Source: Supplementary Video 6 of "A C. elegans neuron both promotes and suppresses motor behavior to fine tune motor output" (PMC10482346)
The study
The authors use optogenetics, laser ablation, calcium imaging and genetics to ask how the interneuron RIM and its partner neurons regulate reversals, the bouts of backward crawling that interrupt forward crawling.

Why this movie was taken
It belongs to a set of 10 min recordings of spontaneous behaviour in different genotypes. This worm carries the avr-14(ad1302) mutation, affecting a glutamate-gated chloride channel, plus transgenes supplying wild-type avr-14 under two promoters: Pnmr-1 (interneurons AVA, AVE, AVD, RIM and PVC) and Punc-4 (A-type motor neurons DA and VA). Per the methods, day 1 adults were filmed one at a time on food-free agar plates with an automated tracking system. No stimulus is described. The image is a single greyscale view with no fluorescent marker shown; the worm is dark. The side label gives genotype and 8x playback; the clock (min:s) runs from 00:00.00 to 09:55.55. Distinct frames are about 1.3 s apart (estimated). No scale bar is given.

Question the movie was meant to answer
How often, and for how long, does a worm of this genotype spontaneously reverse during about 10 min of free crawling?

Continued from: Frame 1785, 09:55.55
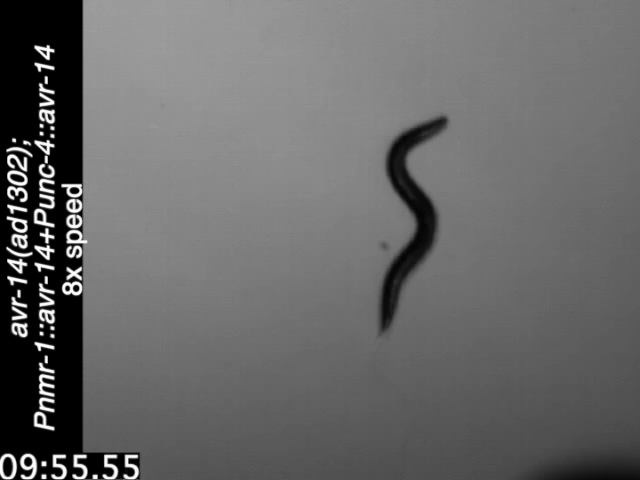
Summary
In C. elegans generally, AVB and B-type motor neurons drive head-to-tail waves for forward crawling, while AVA, AVE, AVD and A-type motor neurons drive reversals. RIM is closely coupled to the backward circuit. AVR-14 lets glutamate inhibit cells, and this mutant has it restored in the backward circuit, RIM, PVC and A-type motor neurons.

Forward crawling dominated, broken by two clusters of reversals. The worm reversed at 00:55–01:00, in three pulses at 01:17–01:28, and at 01:37–01:40, each time ending in an omega turn. It then laid two eggs, by 01:52 and 01:55, and crawled slowly until 03:35, with a short reversal at 03:14–03:16. After a long run it backed at 05:06–05:09 and made an omega turn.

The longest reversal, 06:36–06:44, also ended in an omega turn. Another at 07:06–07:08 did too, and two more followed at 07:16–07:20 and 07:25–07:27. A short one came at 08:19–08:21. The omega turn at 09:12 had no reversal before it longer than about 1 s. Forward crawling then lasted to the end, with a 1 s slip at 09:34. Neuronal activity is inferred from movement throughout.

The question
This worm made about a dozen clear reversals in 10 min, counting each backing bout of about 0.2 body length or more and the pulses at 01:17–01:28 separately. They lasted about 2–9 s, typically about 3 s, and covered from about 0.2 to more than one body length. Seven omega turns occurred, six directly after a reversal. Views 1 s apart make longer missed bouts unlikely, but the shortest could be missed and bout ends are uncertain by about 1 s.

With the same automatic measure, the paper's single wild-type movie gave about 20 such bouts and the single unrescued avr-14 movie about 31, against 11 here. This is the direction expected if restored AVR-14 lowers reversal frequency, but it compares one worm each, with less carefully checked tracking in the other two. Crediting AVR-14 needs many worms per genotype.

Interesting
First, forward sliding nearly stopped in the second in which each egg appeared, and forward speed then stayed at about 0.06 body length per second for over a minute and a half, against about 0.15 before. The brief stops match the known slowing at egg release, attributed to VC motor neurons [PMC5142809]; the long slow phase is less certain. Imaging VC activity in crawling worms, or silencing VC, would test it. The eggs also mark the ventral side, and all seven omega turns curl that way, assuming the worm did not roll over.

Second, reversals clustered, with four bouts between 06:36 and 07:27 after more than a minute of uninterrupted forward crawling. A lasting reversal-prone state is possible; in other work RIM lengthens reversals when depolarised and forward runs when hyperpolarised [PMC8570696]. One worm cannot exclude chance. Bout intervals across many worms, with AVR-14 restored in RIM alone, would test whether glutamate inhibition there sets the spacing.

Third, the worm changed course by about 20° at 04:21 with no backing, by about 30° at 04:55 with a 1 s slip of about 5% of its length, and stalled similarly at 03:50 and 09:34. Head circuits may steer independently, while the slips may be aborted reversals. Confidence is low for the second idea. Calcium imaging of AVA and AVB during such slips, with and without avr-14, could separate these.

